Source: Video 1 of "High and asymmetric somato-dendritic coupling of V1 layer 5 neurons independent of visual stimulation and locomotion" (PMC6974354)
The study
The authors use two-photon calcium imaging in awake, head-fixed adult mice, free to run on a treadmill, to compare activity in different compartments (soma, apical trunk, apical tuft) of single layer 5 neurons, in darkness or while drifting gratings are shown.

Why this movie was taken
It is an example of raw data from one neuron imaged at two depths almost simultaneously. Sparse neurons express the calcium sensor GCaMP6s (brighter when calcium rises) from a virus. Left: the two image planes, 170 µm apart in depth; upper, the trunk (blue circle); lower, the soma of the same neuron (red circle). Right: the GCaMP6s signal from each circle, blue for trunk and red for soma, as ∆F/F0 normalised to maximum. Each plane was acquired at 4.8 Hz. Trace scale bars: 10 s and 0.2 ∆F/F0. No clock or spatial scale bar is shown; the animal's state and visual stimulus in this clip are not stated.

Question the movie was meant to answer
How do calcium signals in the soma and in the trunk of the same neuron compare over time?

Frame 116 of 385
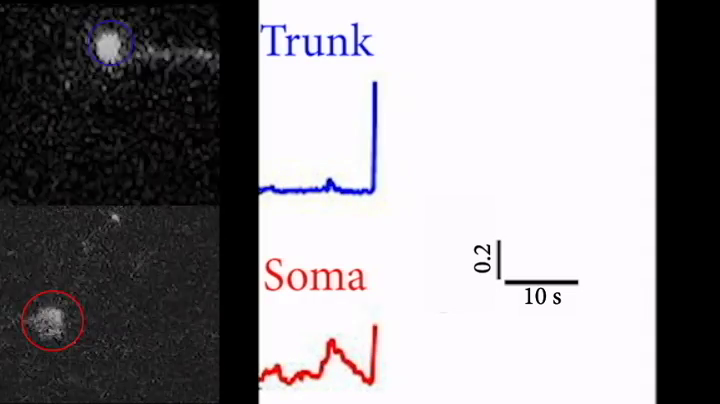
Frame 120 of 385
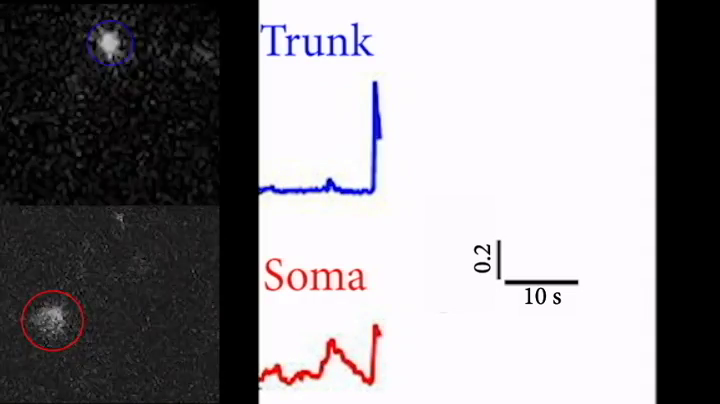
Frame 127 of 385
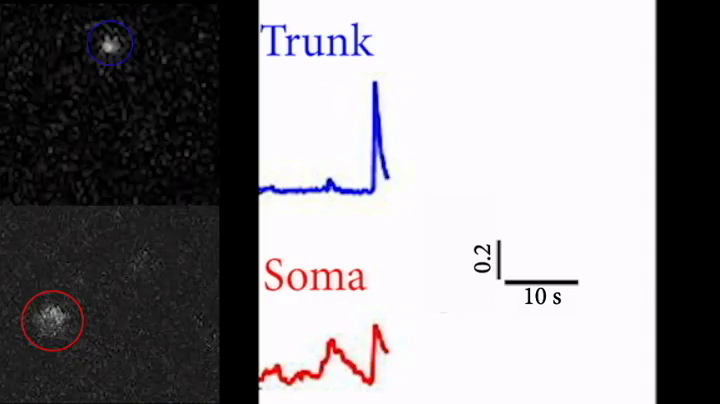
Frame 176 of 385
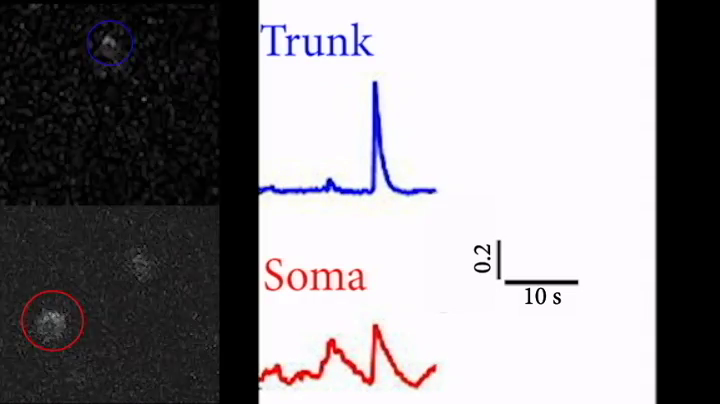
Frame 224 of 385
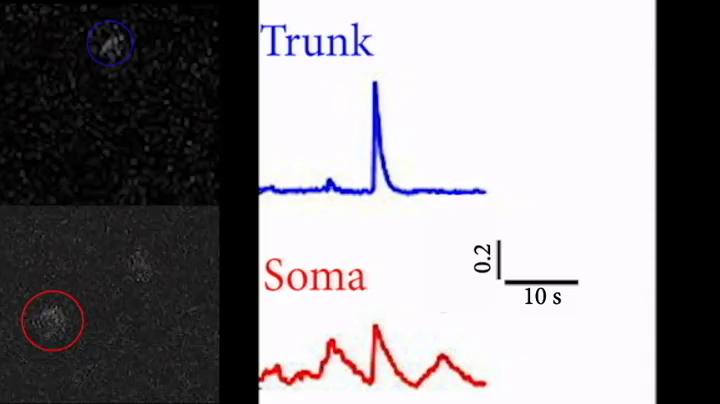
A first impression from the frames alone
Slow somatic calcium rise with no detectable trunk partner. Frames: the soma climbs for nearly 4 s to about 0.15 above its start, peaks near 25 s and decays over 5-6 s while the trunk stays flat. The rise is about four-fifths of the first event, which did show in the trunk. Inference: scattered single spikes may sum in the slowly clearing soma but not in the trunk, or calcium may enter the soma without much spiking. The neuropil change is too small to explain it and the neighbouring cell peaks about 2 s earlier. Depth movement of the soma plane is not excluded. If real, it is an exception to tight compartment coupling.

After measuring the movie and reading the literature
Slow cell-body calcium rise missing from its dendrite
In one neuron, one slow brightening of the cell body had no detectable match in its main dendrite, which is what the authors' movie was chosen to show; low-rate spiking during a visual stimulus is a likely but untested cause.

What would decide the cause, spike recording, a stimulus record and a calcium-insensitive channel, is not in this file. What can be seen is this.

In one neuron, one of four major somatic calcium events has no detectable trunk partner. Between about 21.7 and 25.4 s the soma brightens by about 0.15 normalised units, then decays with a time constant near 2.8 s. The background-corrected trunk changes by -4.8 +/- 3.7 grey levels while the soma gains 24.8 +/- 1.5. The drawn trunk trace rises by at most 1.8 px, about 0.01, together with the background, so a tiny signal is possible. The trunk measurement does find the other three major events. Movement and contamination explain it poorly: position and brightness pattern hold, and a neighbouring cell dims while this soma still brightens.

Why no trunk signal? The reader's first idea, scattered spikes adding up in a slowly clearing soma, is only partly supported. Allowing for the different decays, linear scaling from the first event predicts about 6 px in the trunk, at least three times what was seen. Weak trunk recruitment by low-rate spiking fits better, and the slow event is the gentlest of the four major ones. But gentleness is not the whole story. The small opening event rises more gently still, and yet has a probable trunk partner of +8.0 +/- 3.0; the ramp before the first step has a weak one of +5.6 +/- 3.3. A rule based on rise speed therefore fails on one small event of this clip, and event-to-event inhibition stays open.

Background brightness suggests visual stimulation. All six testable onsets of a 7.42 s grid carry a background rise, near the paper's 3 s grating plus 4 s grey, and the slow rise fills one inferred grating. Four of ten automatic rises fall off the grid, and a random control gives p = 0.02, so this remains suggestive.

The paper already shows the finding. Video 1 is its example of somatic signals absent from the trunk; Figure 3B(iv) stars three similar events and Figure 3C(iv) shows they are common at this amplitude. The authors report asymmetric coupling, so this is no exception to it, and they propose low-frequency back-propagating spikes, with slice support at the more distant nexus. Slice work puts the critical frequency near 90 Hz. Video 2 shows the trunk-without-tuft analogue.

The finding is real, ordinary and in the source paper. Little is left as new: an untested question about rise speed, with a counterexample in the same clip.

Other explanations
Linear summation of isolated spikes with slow somatic clearance, about 13%: predicts 5.6-6.3 px against at most 1.8 px; the marginal partner of the gentler opening event argues further against it, while indicator nonlinearity could rescue it. 
Inhibition along the trunk, varying between events, about 14%: the paper names it; it would explain why a gentle event can have a partner while this one does not. Untested here. 
Somatic calcium without much spiking, about 4%: nothing demands it, nothing excludes it. 
Depth movement, about 3%: centroid and pattern are stable and the neighbour falls from about 23.5 s while the soma still rises; the authors' tdTomato reference is not in the file. 
Contamination, about 1%: soma-plane background changes by 1-2 levels against 26.
Display clipping or trunk insensitivity: not supported for a first-event-sized signal.

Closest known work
PMC6974354 (opened; the source) is nearest: same movie, same event class, same proposed low-frequency spiking. It sorts by amplitude, not by rise speed; that difference is all that is left, and this clip does not support it cleanly. 
PMC4358988 (opened): mouse V1 layer 5 slices, critical frequency 89.7 +/- 17.1 Hz for dendritic calcium spikes; same mechanism, no in vivo calcium imaging. 
PMC13537764 (opened): frontal layer 5 somata more active than tufts (median 0.240 against 0.138 Hz); other area, not paired within cells. 
Beaulieu-Laroche et al. 2019: read only as quoted in the source (73.4% of somatic events paired with dendritic ones). 
PMC10192216 and PMC3693071: search openings only.

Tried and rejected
Rejected on my own data: 'the trunk answers only fast steps' (opening event and ramp speak against it). Looked for a hidden trunk response by window means, 3-frame maxima, background correction and drawn trace: none above about 0.01. Looked for lateral or depth movement: none sufficient. Linear spike-sum model over-predicts the trunk for all decay constants tried, but it rests on one clip and assumes a linear indicator. Periodicity: 7.7 s by spectrum (0 of 500 AR(1) surrogates reached it), 7.42 s from five hand-picked onsets, weaker with automatic rises (p = 0.02, 150 random draws). The video trunk plateaus near 178, so large-event ratios use the drawn trace.

